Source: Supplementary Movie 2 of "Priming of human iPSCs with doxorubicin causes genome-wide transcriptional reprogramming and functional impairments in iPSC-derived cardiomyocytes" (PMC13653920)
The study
The authors give human induced pluripotent stem cells (line iPS(IMR90)-4) a short, low-dose pulse of the chemotherapy drug doxorubicin, differentiate them into cardiomyocytes (iCMs), and compare these with untreated iCMs and with iCMs treated after differentiation.

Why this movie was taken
It is one of four live videos, one per treatment, used to analyse contraction. If it is Movie 2, the cells received doxorubicin (18 nM, 2 h) only at the stem-cell stage, before differentiation, and a mock treatment later. Filmed on day 9 of differentiation in a culture well, single view, transmitted light, 20x magnification. No fluorescent marker is described, so colours report nothing specific. Acquired at 60 frames per second for about 20 s; many frames in this file are repeats. No clock or scale bar is visible in the frames supplied.

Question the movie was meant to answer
Do the cells in this culture contract spontaneously, and if so where, how often and how regularly?

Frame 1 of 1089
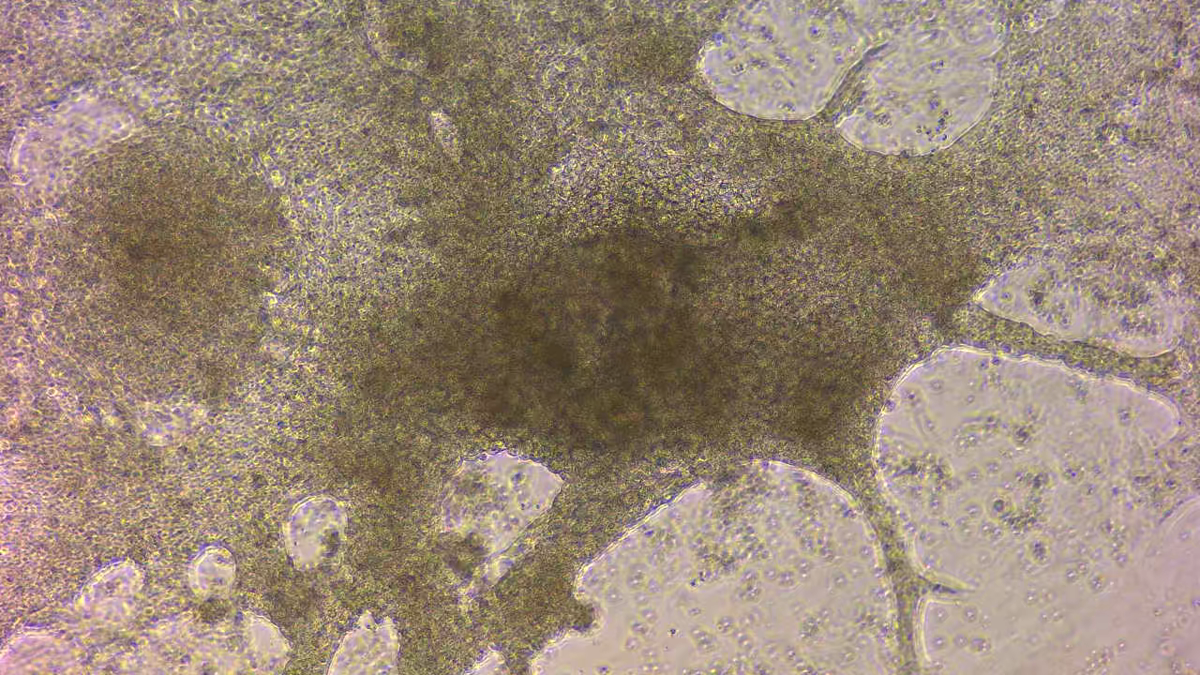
This culture is a day-9 sheet of cells differentiated from human pluripotent stem cells, probably a mix of young cardiomyocytes and other cell types. In such cultures, immature cardiomyocytes usually pace themselves: membrane pacemaker currents and rhythmic calcium release from internal stores trigger action potentials, calcium rises, and myosin pulls on actin in still-disordered sarcomeres. Gap junctions pass the excitation on, so coupled cells shorten almost together.

If this is Movie 2, the cells met doxorubicin, a topoisomerase II poison that breaks DNA, only as stem cells. The film therefore asks whether their descendants still beat, and where and how regularly.

The cells have piled into a thick central mass and a second mound beside it, where stacked tissue blocks the light, joined by thinner, granular sheet. Around them the tissue has opened into gaps with smooth, inward-curving edges, crossed by narrow cords, as expected of a cohesive layer under tension that has pulled away from the dish. Small rounded bodies in the gaps may be loose or dying cells. Gaps are common in untreated cultures too, so they do not by themselves indicate drug damage. One still frame cannot show beating or identify the cardiomyocytes; displacement of gap edges and cords should reveal any contraction.

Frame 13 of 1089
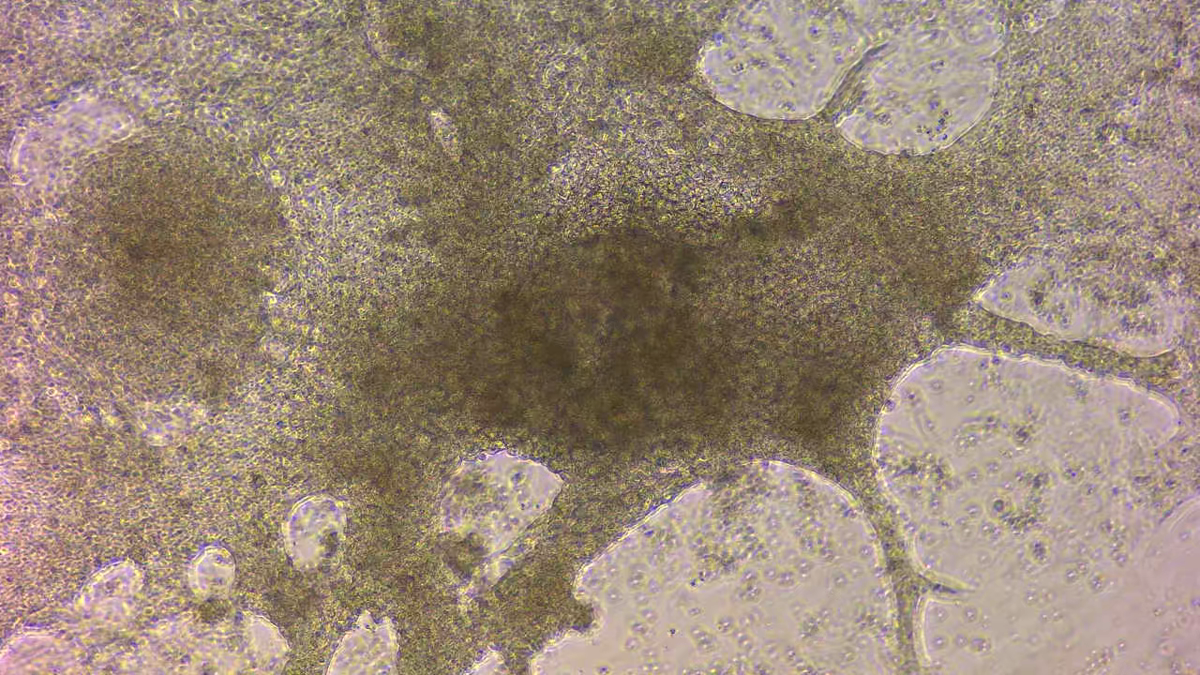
The sheet shows no visible contraction over this interval, about 0.2 s if the file plays at its acquisition rate. The gap margins, the narrow cords and the edges of both thick mounds hold their positions, and the slight changes in grain within the tissue are no larger than the flicker between neighbouring frames.

This stillness does not mean the cells cannot beat. Young stem-cell-derived cardiomyocytes in other cultures often pause for a second or more between beats. During that pause, calcium has been pumped back into stores or out of the cell, few myosin heads pull on actin, and pacemaker currents slowly bring the membrane back toward threshold. The tissue here could be in such a rest, could lack working cardiomyocytes, or could be contracting too weakly to move its borders. The smooth, curved gap edges still suggest steady tension, but non-muscle cells can produce that too.

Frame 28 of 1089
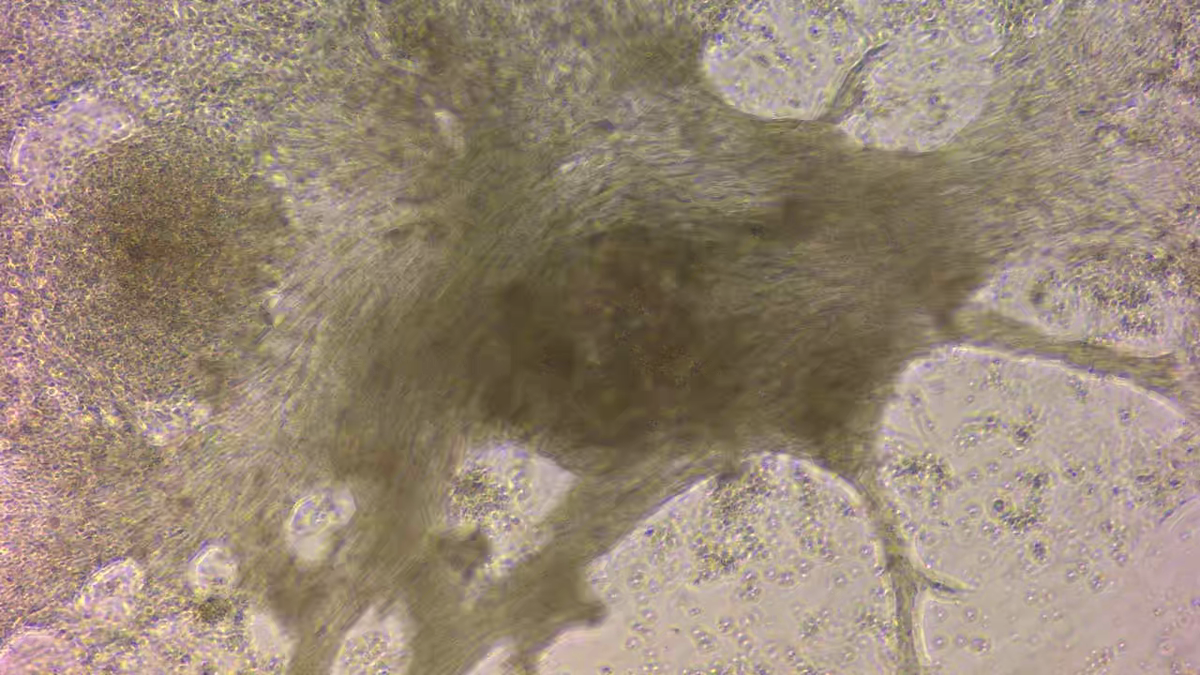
The cardiomyocytes have begun to contract, so the earlier stillness was a pause and this culture does contain working muscle. The tissue is at rest through frame 23. In the next distinct image, about 0.13 s later at the acquisition rate, its grain is drawn into streaks. The central mass, its flank and the strips between the small gaps have all been pulled toward the far side, away from the second mound. Tissue past the upper gaps has moved the opposite way, so the first pull probably comes from the far-side tissue in between, and the mass and strips may be largely dragged. Debris on the dish within the gaps stays sharp and in place, which argues against a bump to the dish.

An action potential has probably opened L-type calcium channels, with added release from internal stores, letting myosin pull on actin. The second mound stays comparatively sharp, so it is probably non-contractile, uncoupled or firmly anchored. One onset cannot yet give rate or regularity, or locate the pacemaker.

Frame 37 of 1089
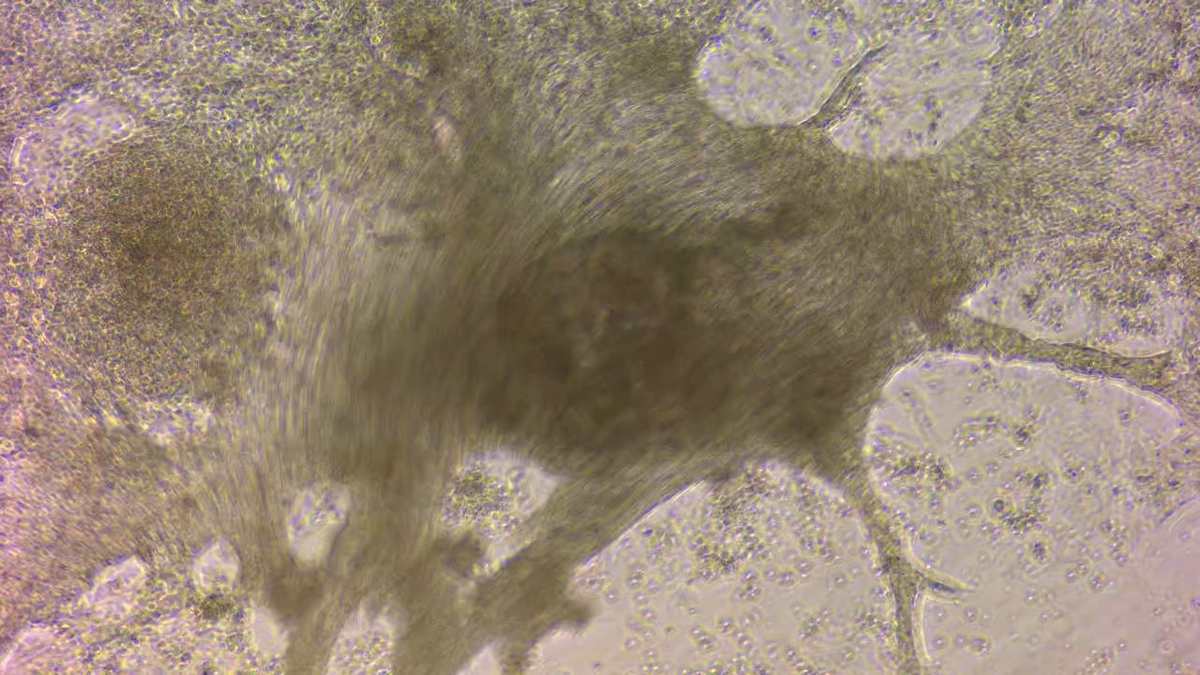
The beat reverses its pull. The far side, toward which the tissue had just been drawn, now moves back past its resting place toward the central mass, and its gap borders go with it. The strips between the small gaps have lost their sideways shift but still sit slightly toward the mass. This convergence suggests that tissue within the mass or its flank is now shortening, after the far side pulled first.

The two sides are not moving alike. Tissue near the far gaps has regained sharp grain, so its movement has probably slowed, whereas the flank facing the second mound is now streaked by fast motion. This could reflect conduction delay or different mechanical loads. The two cords shift at their bases while their outer parts barely move, so they are probably anchored tethers being stretched, storing elastic recoil.

The apparent hold through frame 33 is repeated images, not a plateau, so onset times remain coarse. The second mound still does not visibly contract.

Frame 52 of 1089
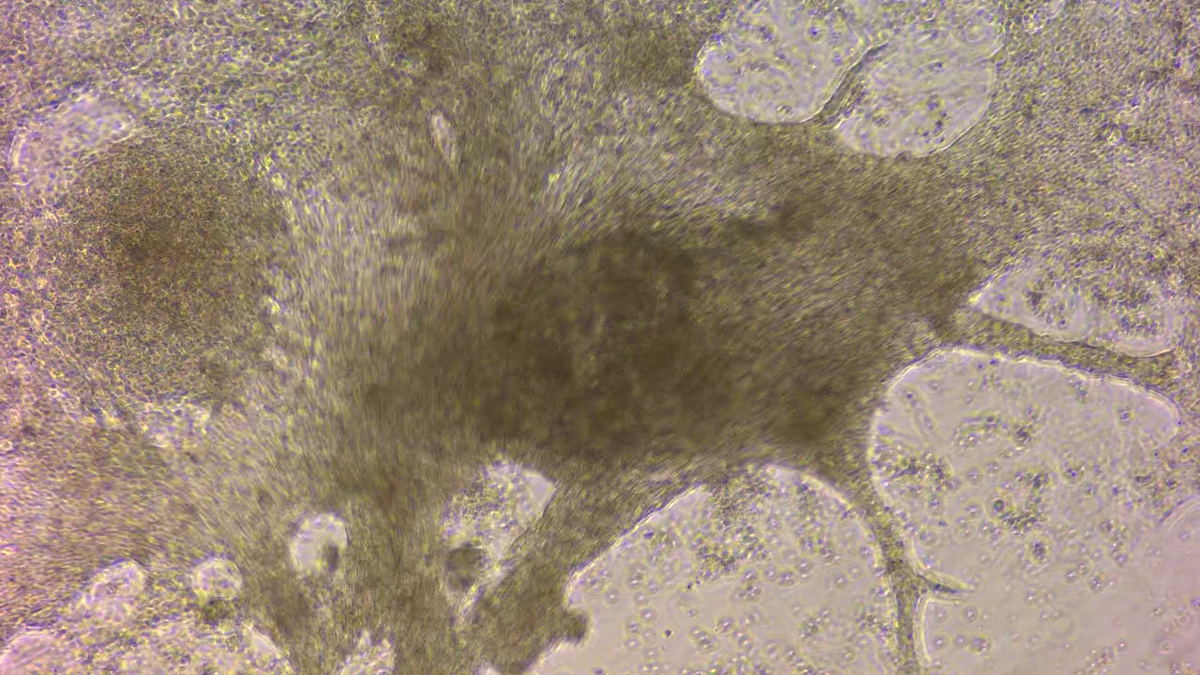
The beat passes on to the flank and strips while the far side begins to relax. By frame 45 the flank facing the second mound has been carried outward, away from the mass, and has regained sharp grain near its turning point, while the strips below it are still streaked. By frame 52 the far gap borders are already returning to rest, but the strips and small gap margins lie at their furthest outward, and the outer ends of the strips have moved more than the tissue above them. The strips, or tissue beyond them, are therefore probably shortening last and hauling the mass and flank after them.

Far tissue moved first and lengthens first, so the delay between regions persists, consistent with conduction delay or uneven load. Relaxation there probably reflects SERCA and sodium-calcium exchange lowering calcium, so that myosin releases actin and stretched cords and sheet recoil.

The strips reach this outward peak about 0.4 s after the first movement at the acquisition rate, though repeated images blur the timing. The second mound stays sharp and does not visibly contract.

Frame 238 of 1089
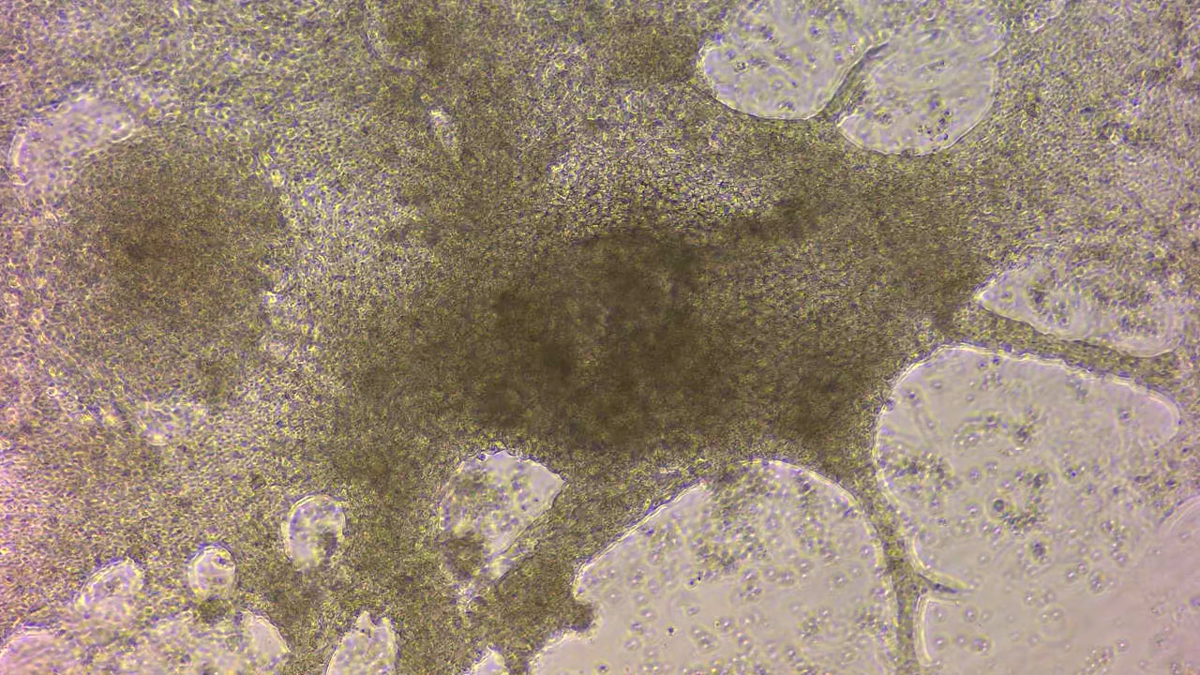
The cardiomyocytes have beaten twice more and fully relaxed, so the culture contracts repeatedly. The new beats begin near frames 93 and 173, giving intervals of about 1.1 and 1.3 s at the acquisition rate, so the rhythm so far is slow and slightly uneven.

Both beats replay the first one's order. At frames 87 and 165 the far side has just stirred while the strips between the small gaps are still at rest. The whole sheet is then drawn toward the far side, after which the far side swings back and the flank and strips are pulled outward, reaching their limit near frames 189-200 in the latest beat. A repeated order suggests one pacemaker region, probably in the far side or beyond the field, with a stable conduction path, although fixed mechanical loads would also shape it.

The tissue is sharp by frame 213 and rests through 238, at least 0.4 s, probably while calcium is low and pacemaker currents depolarise the membrane. The second mound remains nearly still.

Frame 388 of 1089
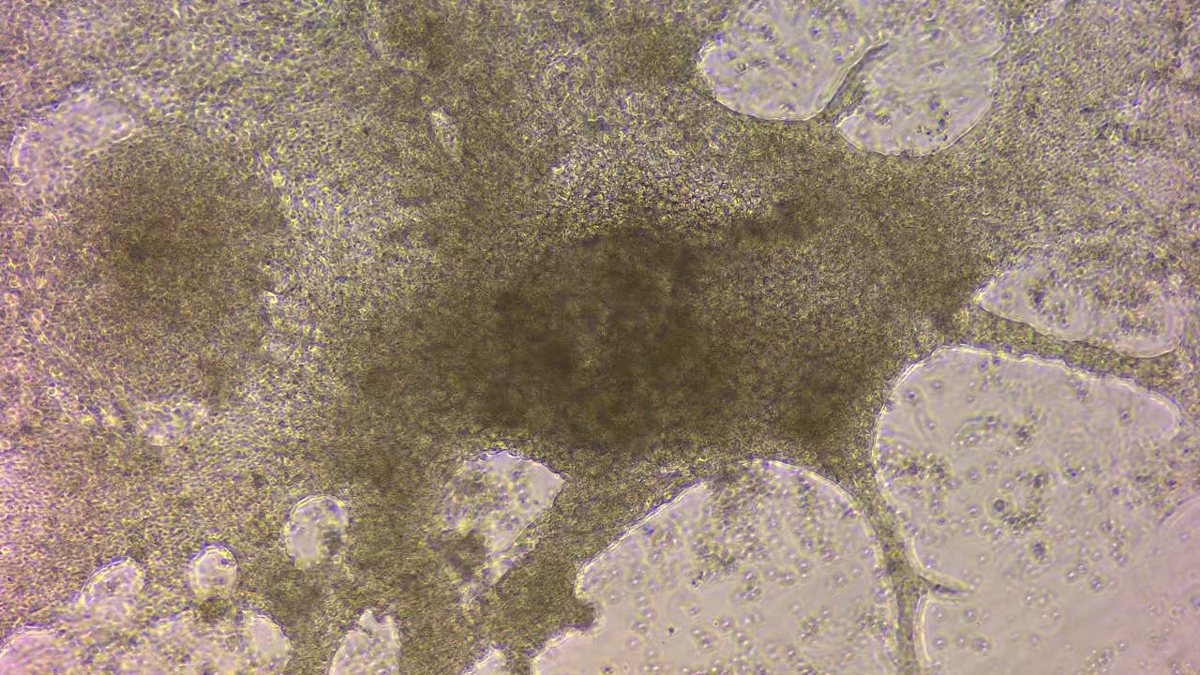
The cardiomyocytes reverse the order of their beat and speed up. The beat near frame 247 still follows the early pattern, with the sheet drawn first toward the far side. By frames 307-313 the strips between the small gaps stir while the far side is still at rest, and by 315-321 the strips and flank are pulled strongly outward, toward the small gaps and the side of the second mound. By 331 they have swung past rest toward the mass and far side. The beat near 357 repeats this new order: outward at 355-369, past rest the other way by 371-375, settled by 388.

The interval shortens from about 1.2 s before frame 247 to about 1.1 s at the switch and then about 0.7 s at the acquisition rate. A faster pacemaker in or beyond the strips has probably taken over. Pacemaker sites are also known to shift in other stem-cell cardiomyocyte cultures [PMC8920264]. A changed conduction path is an alternative. Inertia is a poor explanation for the swing in such soft, viscous tissue, so later-shortening tissue toward the far side probably hauls the strips back.

Gaps and cords return to their earlier resting shape without visible tearing. The second mound stays nearly still.

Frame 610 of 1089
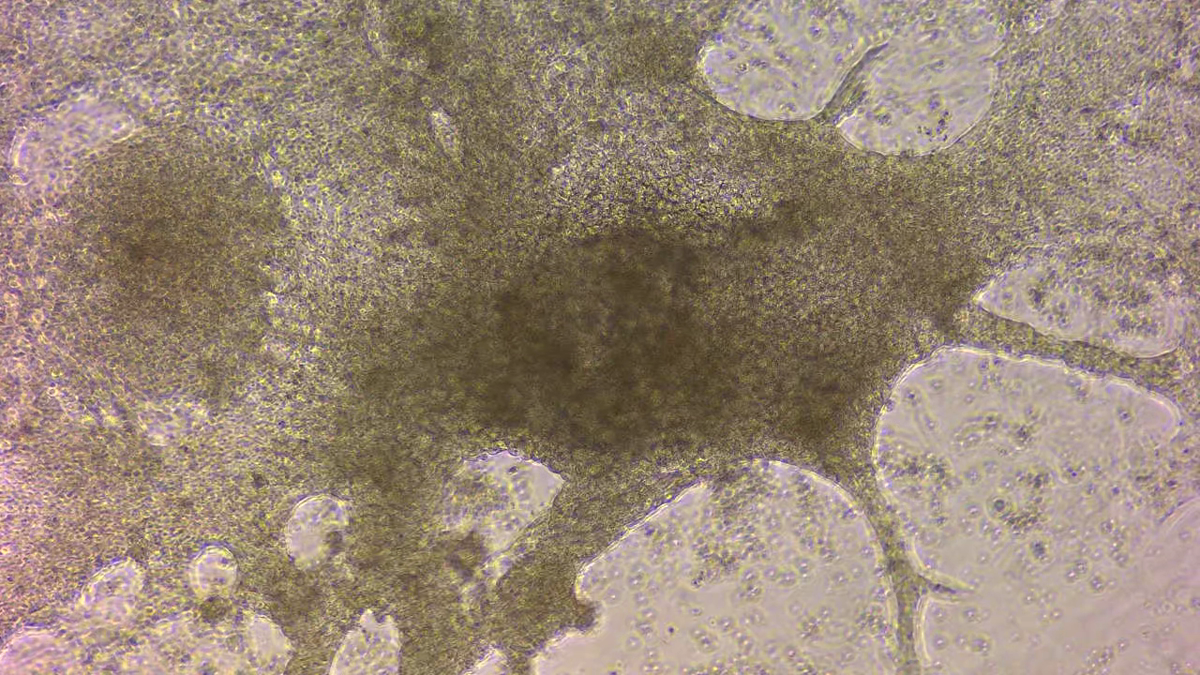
The cardiomyocytes still beat in the strips-first order, and the tissue returns to the same resting shape: gaps and cords match frame 388, with no visible tearing or retraction. Four beats begin near frames 409, 459, 515 and 565, so the rhythm has become fairly regular at about 0.87 s, close to 70 beats per minute at the acquisition rate. The second mound still does not visibly beat.

At frames 401 and 507 the strips stir while the far side is at rest. In the latest beat the strips and near flank are outward by 565 with the far side still in place, and the far side follows by 573. The strips then swing past rest toward the mass by 581-595 and ease back by about 605. This supports activation that starts in or beyond the strips, with later shortening toward the far side hauling them back.

The lag of roughly one image, about 0.13 s, is long for conduction alone: about 35 mm/s was measured at day 18 in a related culture [PMC5339708], which would cross a millimetre in about 30 ms. Slower coupling at day 9, uneven load or coarse image timing may contribute.

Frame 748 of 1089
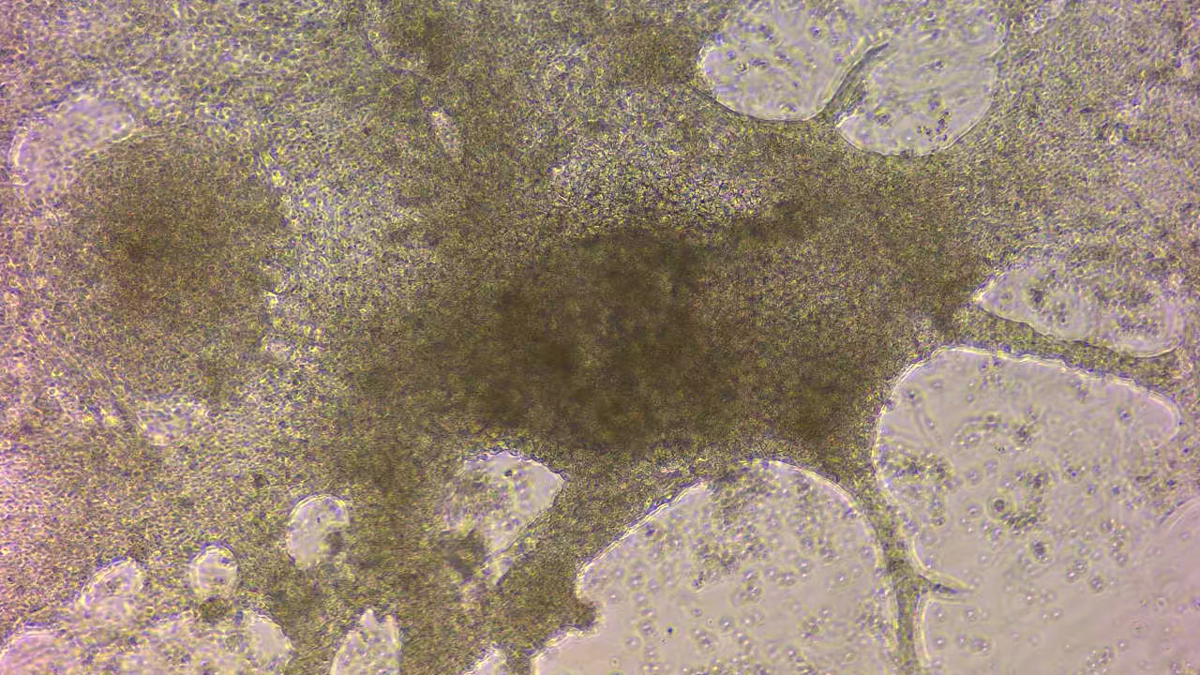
The cardiomyocytes keep beating in the strips-first order, and the sheet returns to the same resting shape: gaps and cords at frame 748 match frame 610, so there is no visible tearing, retraction or lasting change in tone.

The latest beat supports activation in or beyond the strips. The sheet rests through frames 703-716; by 723 the strips and near flank are streaked while the far side is still sharp. By 729 the strips are displaced outward and the far gap border has been drawn inward. By 735-747 the strips have swung past rest toward the mass, probably hauled by later-shortening tissue as they relax. A sequence this stable since about frame 313 fits one leading pacemaker and conduction route, though fixed anchorage would also shape it. The second mound stays sharp.

Beats begin near frames 623, 675 and 727, about 0.87 s apart at the acquisition rate, so the pace matches that of the preceding beats and the rhythm is regular within the roughly 0.13 s set by repeated images.

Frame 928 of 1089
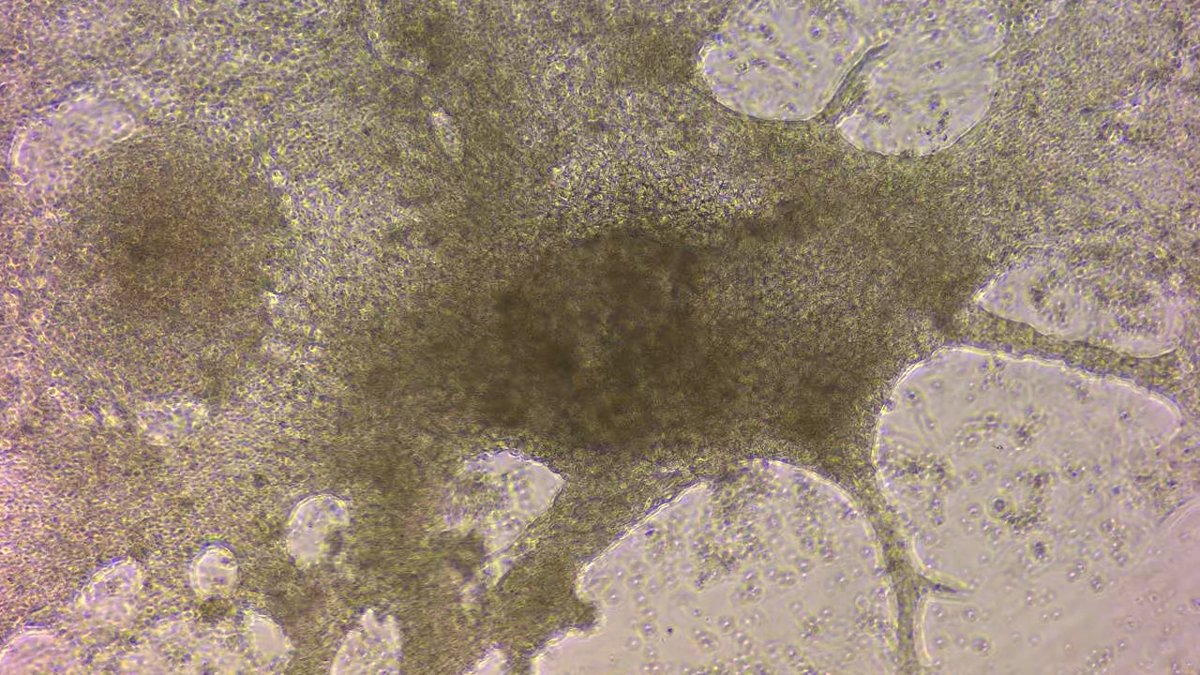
The cardiomyocytes slow down without changing the order of their beat. Beats begin near frames 777, 841 and 907: after one interval of about 0.83 s come two of about 1.1 s at the acquisition rate, with a rest through frames 877-903 of at least 0.4 s. Slower diastolic depolarisation or calcium-store refilling at the same pacemaker could lengthen the pause.

The strips and near flank still lead: at frames 841 and 905 they are streaked or displaced outward while the far side is sharp. By 909 motion is widespread and the far side is drawn toward the mass. By 915 the strips and small gaps have swung past rest toward the mass, and the small gaps narrow as their outer margins follow. This late convergence fits delayed shortening of the mass or far side. Because the slower beats keep the same order, slowing alone does not bring back the far-side-first pattern of the opening beats.

Relaxation is nearly complete by 928, probably as calcium falls. Gaps and cords match frame 748 without visible tearing, and the second mound stays nearly still.

